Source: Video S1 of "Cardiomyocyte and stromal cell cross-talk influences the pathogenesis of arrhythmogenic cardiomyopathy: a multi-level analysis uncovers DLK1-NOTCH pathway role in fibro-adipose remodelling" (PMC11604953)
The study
The authors co-culture human iPSC-derived cardiomyocytes (85%) with primary human cardiac mesenchymal stromal cells (15%) as a monolayer on Matrigel-coated coverslips for 10 days. Each cell type is either healthy control or carries a PKP2 mutation (c.2013delC) from a patient with arrhythmogenic cardiomyopathy, giving four combinations.

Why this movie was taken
It is one of four movies accompanying the contractility measurements. It is a single-panel, greyscale, unstained transmitted-light view with no fluorescent marker; contraction is read only from movement of the image. Monolayers were filmed with a 40X air objective at 100 frames per second for 20 s, at about 37 °C in Tyrode's solution, either beating spontaneously or paced by electrodes at 0.5, 1 or 2 Hz after 20 s of prior stimulation. No caption, label, clock or scale bar is given. The first of the four is possibly the all-control co-culture, but the combination and pacing rate are unsure, and many frames in the file are repeats, so the playback timing is uncertain.

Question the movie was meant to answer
How does this monolayer contract and relax over time, and how regular is its beating?

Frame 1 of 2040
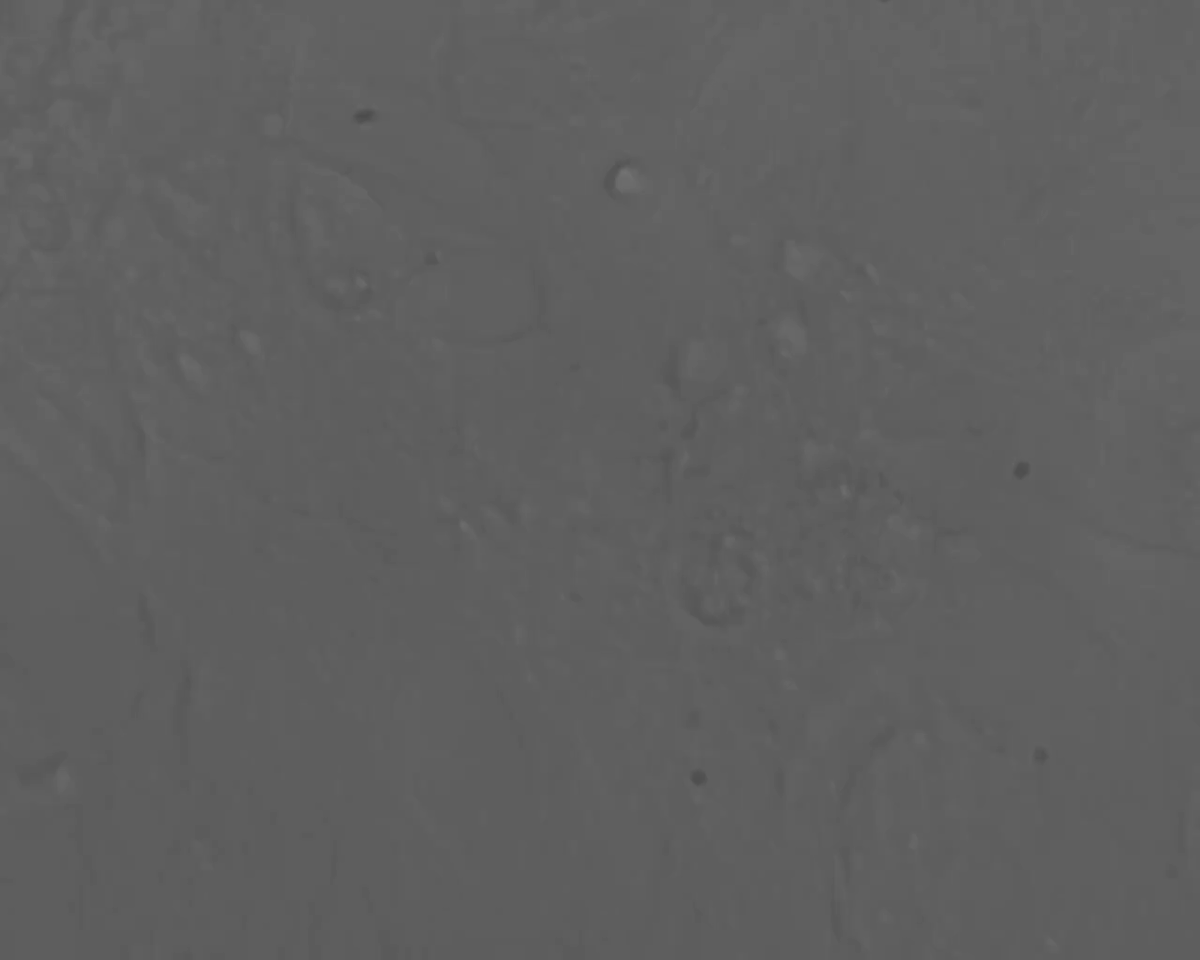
The system is a thin sheet of human iPSC-derived cardiomyocytes with a minority of cardiac mesenchymal stromal cells, spread on Matrigel. In cardiomyocytes generally, an action potential opens L-type calcium channels, calcium entry triggers further release from the sarcoplasmic reticulum, and calcium bound to troponin lets myosin pull on actin. Relaxation follows as SERCA and the sodium-calcium exchanger clear calcium. Gap junctions pass the excitation between cells, while desmosomes, which contain plakophilin-2 (PKP2), hold neighbours together under load. A PKP2 mutation could therefore disturb both force transmission and rhythm, and stromal cells may add to this through matrix, secreted factors or coupling. The experiment asks how strongly, how fast and how regularly the sheet shortens and recovers.

Here the cells form a flat, apparently continuous layer, so thin that their borders appear only as faint curved lines. Granular, vesicle-rich patches and rounded bodies near the centre probably mark thicker perinuclear cytoplasm, with perhaps a few loosely attached or dying cells on top. Without a marker, myocytes and stromal cells cannot be told apart, and no sarcomere striations are resolved. One still cannot show whether the sheet is resting or contracted, so this frame serves as a positional reference, with the granules as natural tracers for shortening.

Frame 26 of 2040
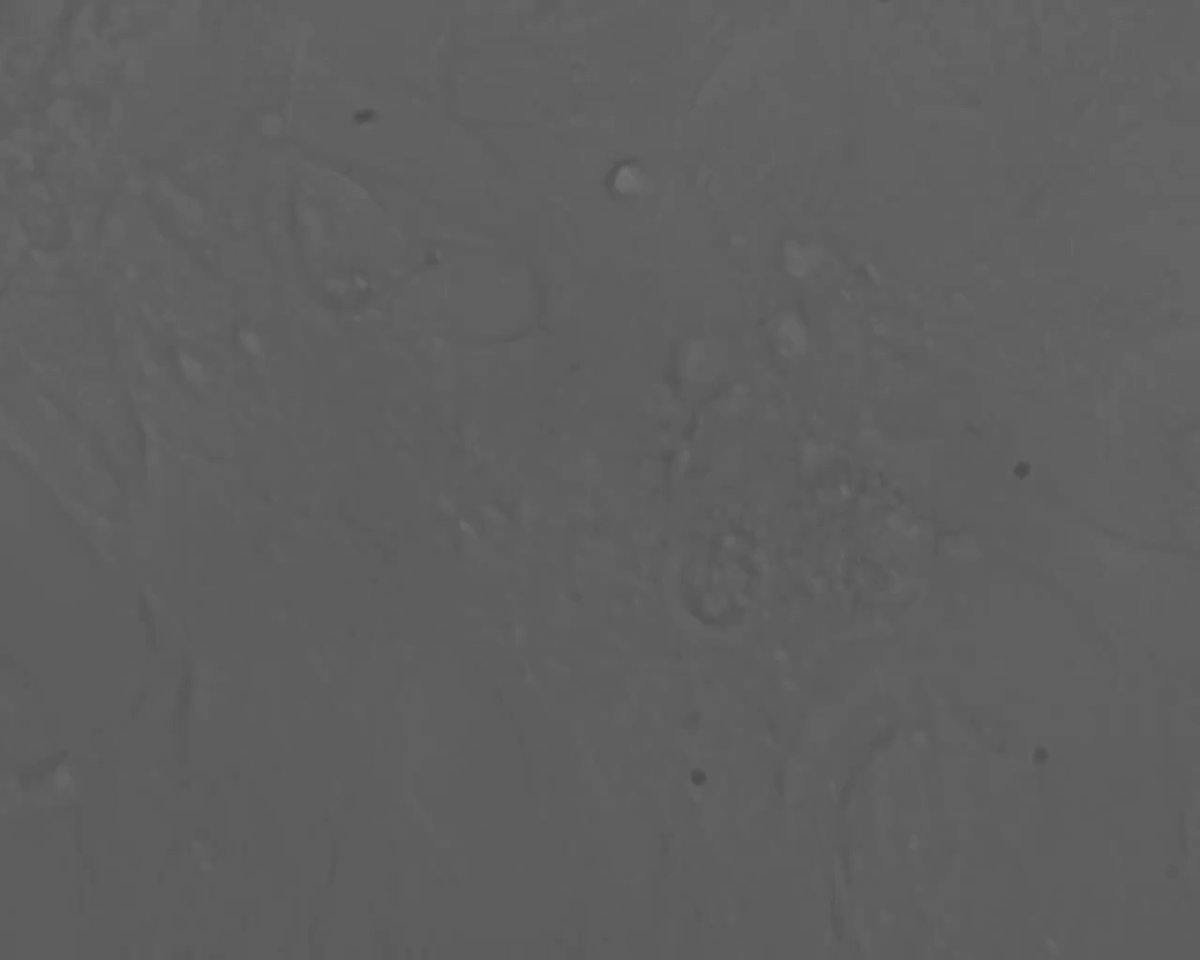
The sheet does not visibly shorten or relax over this interval. The granules beside the rounded, vesicle-rich cell body and the curved cell borders keep their positions and spacing, and the faint texture changes are no larger than compression flicker.

The myocytes are probably in diastole, with cytosolic calcium low and few cross-bridges cycling. A twitch in iPSC-derived cardiomyocytes usually rises and falls without a long plateau, so a held position suggests rest more than sustained contraction. If so, the first frame is a resting reference, though only a visible beat can confirm it.

At the stated recording rate, 25 frames would span about a quarter of a second, which fits easily between beats at 0.5 or 1 Hz and possibly at 2 Hz. Repeated frames make that duration uncertain. The stillness therefore cannot distinguish a normal pause from a weakly contracting or non-contracting patch, and it says nothing yet about rhythm or genotype.

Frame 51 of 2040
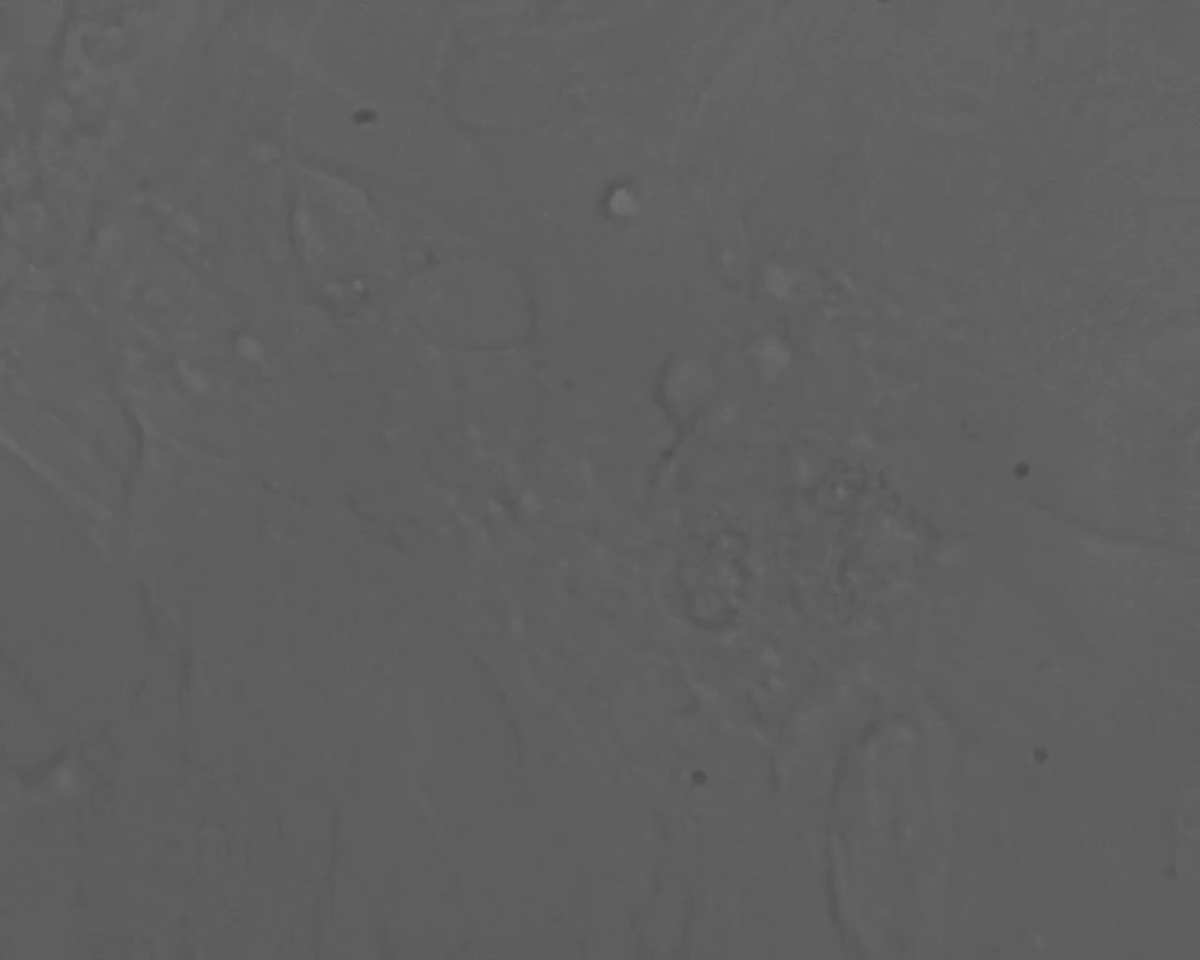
The myocytes now contract, giving the first visible beat: the rounded bodies above the granular perinuclear patch move toward it together, while the patch itself shifts only about a third as far. Their spacing from it closes, so the sheet is shortening locally. Stage drift would carry every cell the same way, but here cells on opposite sides of the patch move toward each other and some borders barely move. The bodies travel with the sheet, so they are attached to it rather than floating.

Shortening runs fastest through the middle of the interval, then slows almost to a halt, as expected when cytosolic calcium has peaked and cross-bridge force balances the load from neighbours and matrix. The rise takes roughly 20 frames, about 0.2 s if the recording rate holds. Cell borders also look crisper, but the whole field sharpens in a single step early in the rise, so this is video encoding and does not show cells thickening.

Movement differs across the sheet: the cells beyond the rounded bodies hardly move at their far border, so the region between is stretched while others shorten. Some cells may pull while others, possibly stromal cells, are carried passively. This supports the earlier resting reading and excludes a non-contracting patch, but relaxation and rhythm remain unseen.

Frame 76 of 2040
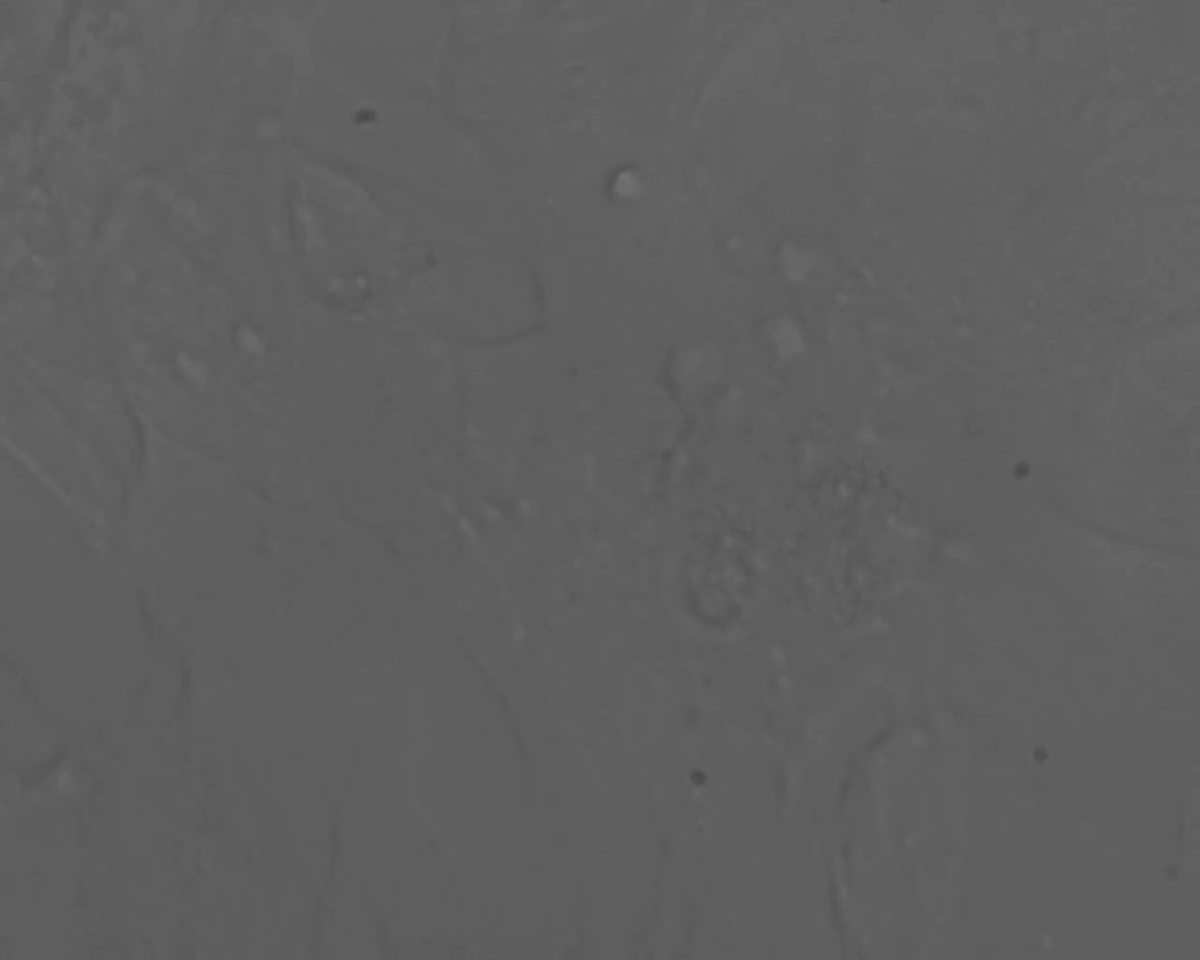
The myocytes have begun to relax. The rounded bodies above the granular perinuclear patch first hold almost still for a few frames, then travel back away from it together at a fairly steady pace. The patch itself moves much less and cells on its far side move back the opposite way, so the sheet really is lengthening again. The brief hold marks peak shortening, with no long plateau, as expected of a twitch.

Underneath, SERCA and the sodium-calcium exchanger are probably lowering cytosolic calcium, so cross-bridges detach while stretched neighbours and matrix pull the cells back out. The bodies recoil as a group and no gaps open between cells, so attachments appear to hold at this load, though junctions are not resolved.

Recoil has already lasted roughly 20 frames, as long as the rise, and about a fifth of the displacement is still left, so relaxation may be the slower phase. Only a return to a stable resting position will show its full duration, and rhythm needs a second beat.

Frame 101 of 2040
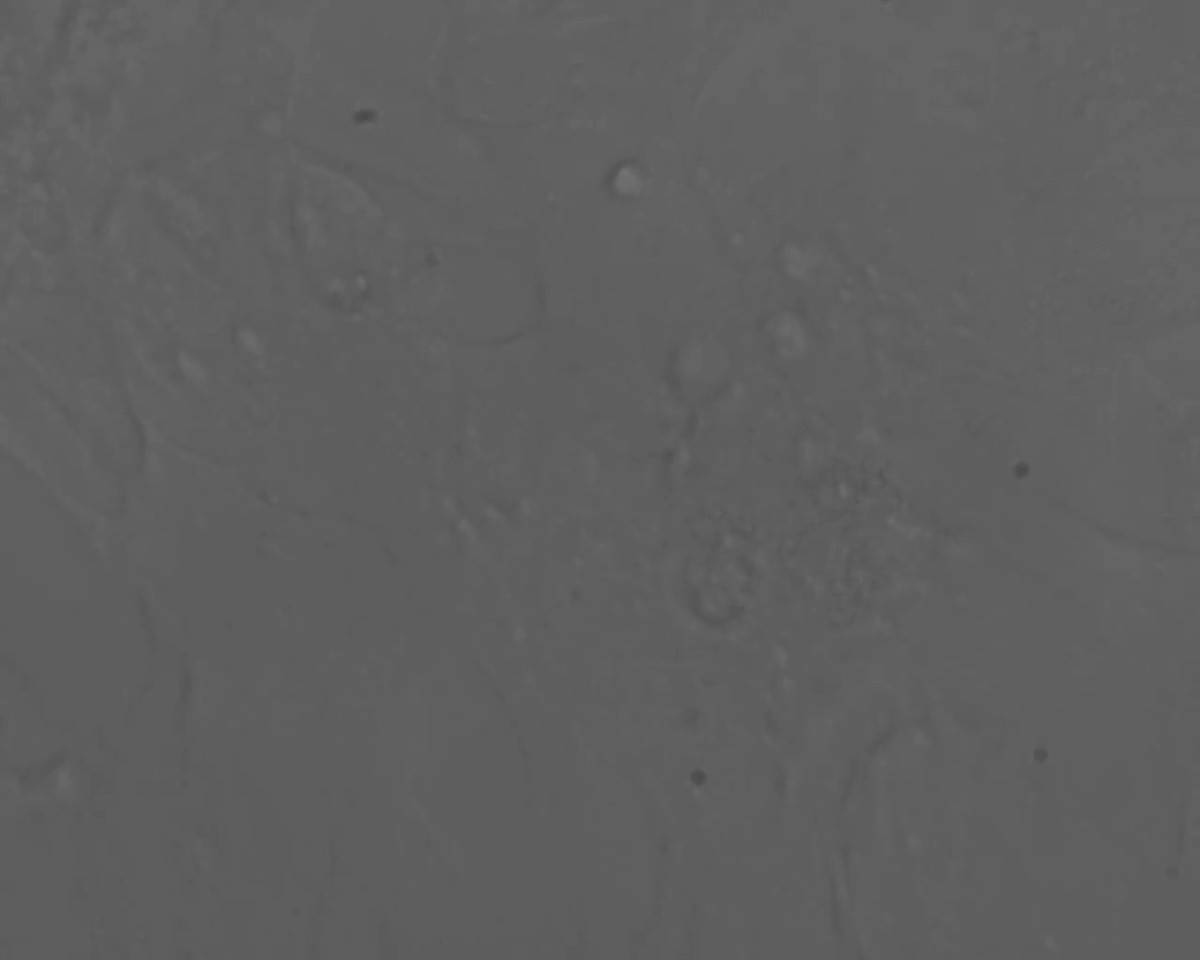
The myocytes finish relaxing and settle into diastole. The rounded bodies above the granular perinuclear patch creep only a little farther from it, mostly in the first 10 to 15 frames, then hold almost still. This slow creep is the tail of the recoil, because it continues the same path back to the resting position.

The slowing fits a falling restoring force: as the last cross-bridges detach and calcium is probably returned to the sarcoplasmic reticulum or extruded, the stretched neighbours and matrix have little strain left to release. Lengthening took roughly 30 frames or more against about 20 for shortening, which supports the earlier suggestion that relaxation is the slower phase.

No second beat has begun some 70 frames after the first started. At a true 100 frames per second that would argue against regular 2 Hz beating, but repeated frames weaken the inference. Regularity still cannot be judged from one beat.

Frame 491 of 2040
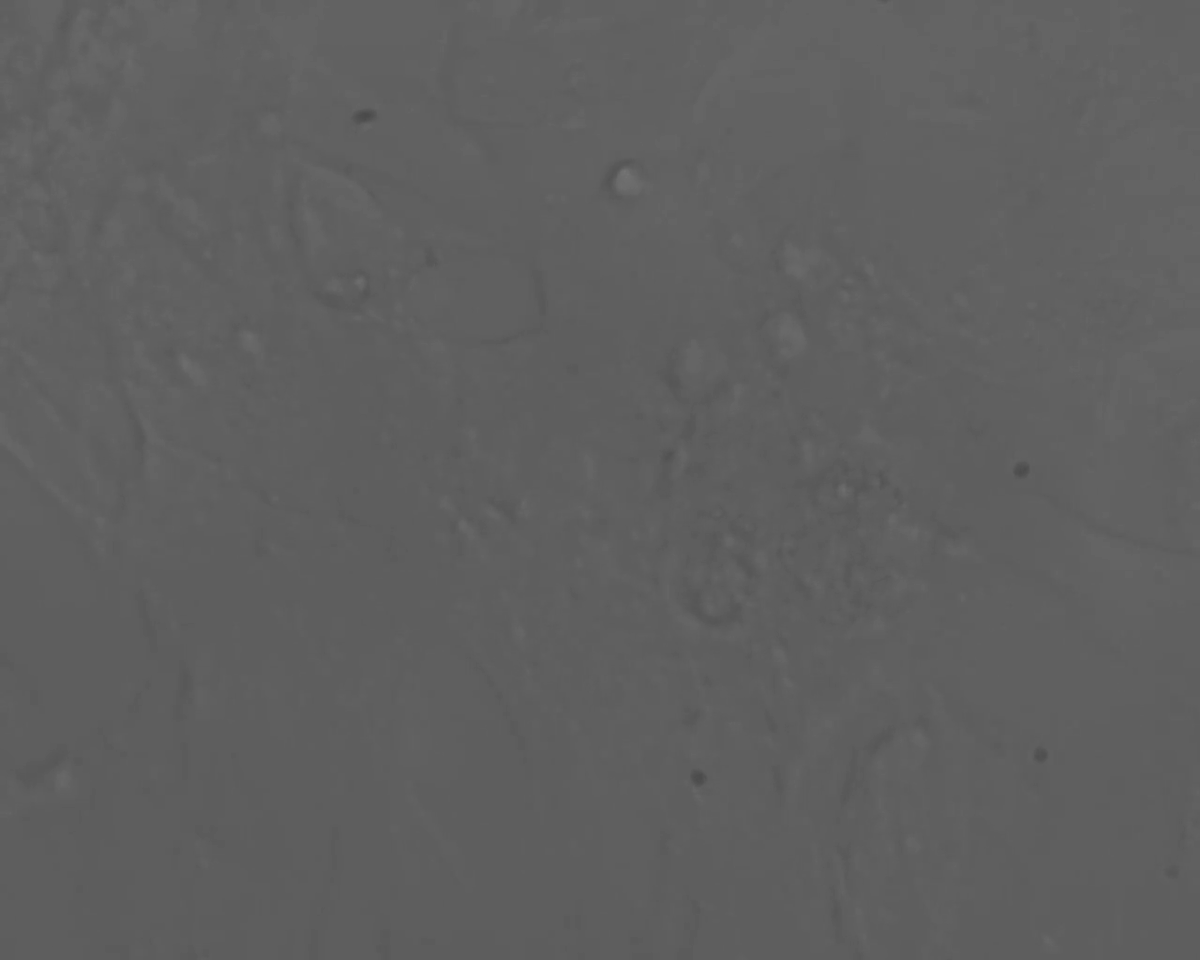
The sheet keeps beating, with four more twitches in this interval, about 99 to 100 frames apart, and it returns to the same diastolic length after each. In the latest cycle, the rounded bodies hold still, start toward the granular patch between frames 416 and 429, are most of the way by 441, peak near 450 and are nearly back by 479. Path and extent closely resemble the first beat, suggesting that calcium release and cross-bridge recruitment are similar each time. The thin border or process below the largest body kinks and shortens at peak and lengthens again on recoil, so this link is probably compressed elastically.

Resting positions at frames 101 and 491 nearly coincide, and no gaps have opened, so calcium removal is probably complete enough to prevent residual tension, and attachments hold.

These intervals fit regular beating near 1 Hz if the recording rate holds, and remove the case for 2 Hz. Pacing and a steady spontaneous rhythm would look alike, though successive intervals already agree within about a frame or two.

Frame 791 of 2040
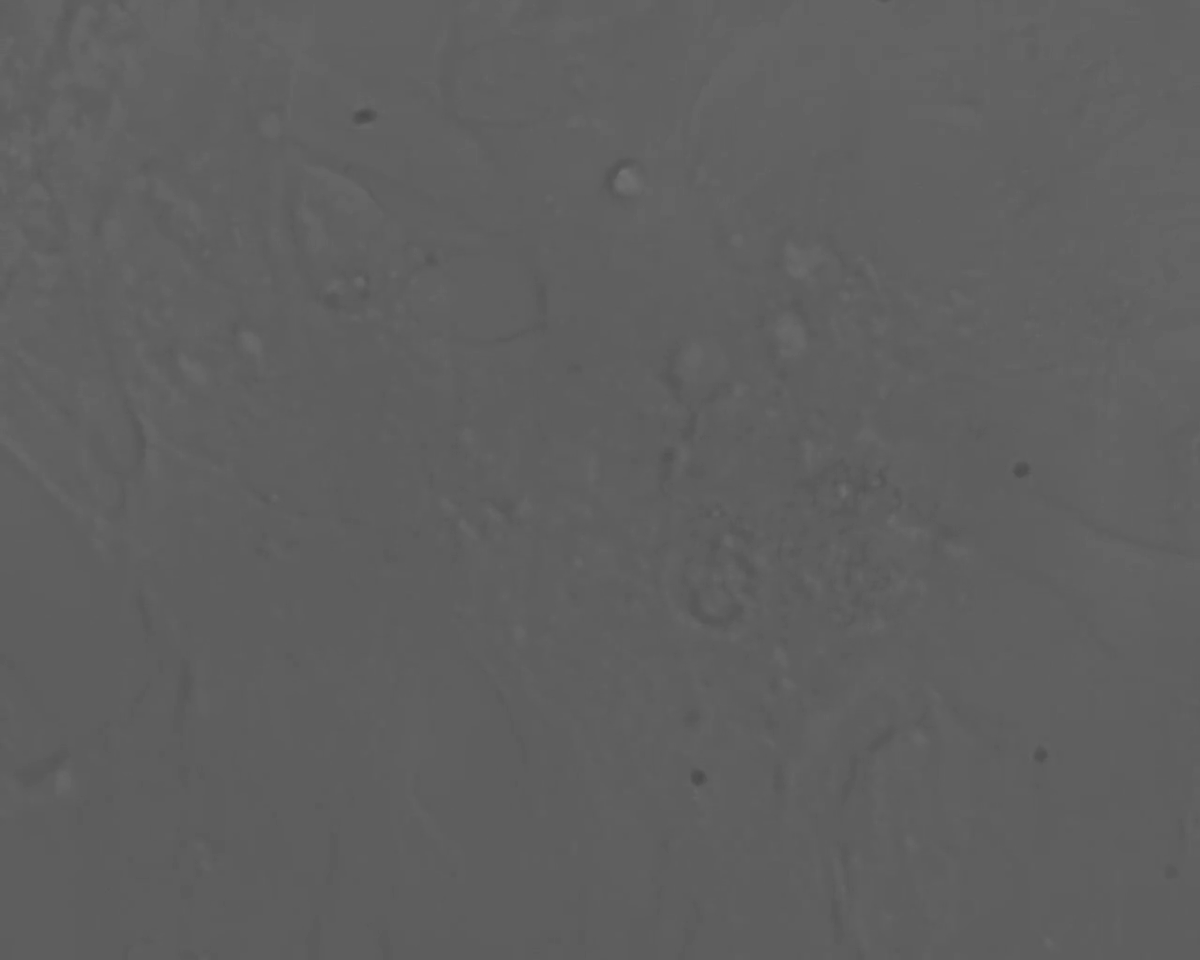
The sheet is still beating with the same twitch and recovers to essentially the same diastolic length after each of the three beats in this interval. In the latest cycle the rounded bodies rest until about frame 716, are moving toward the granular patch by 729, hold near peak at 741 to 753 and are almost back by 779. The flexible link kinks and straightens as before. Contraction therefore shows no run-down, and no residual tension is evident, suggesting that each beat's calcium release is balanced by its removal.

This onset falls three beats and about 298 frames after the one in the previous note, and seven beats and about 696 frames after the first. The mean period is thus just under 100 frames, and the timing has not drifted.

Such steadiness fits 1 Hz pacing, if the recording rate holds, but a stable spontaneous pacemaker could match it. No early or skipped beat interrupts the series so far, so a paced rhythm is not hiding a beat that the next stimulus reset.

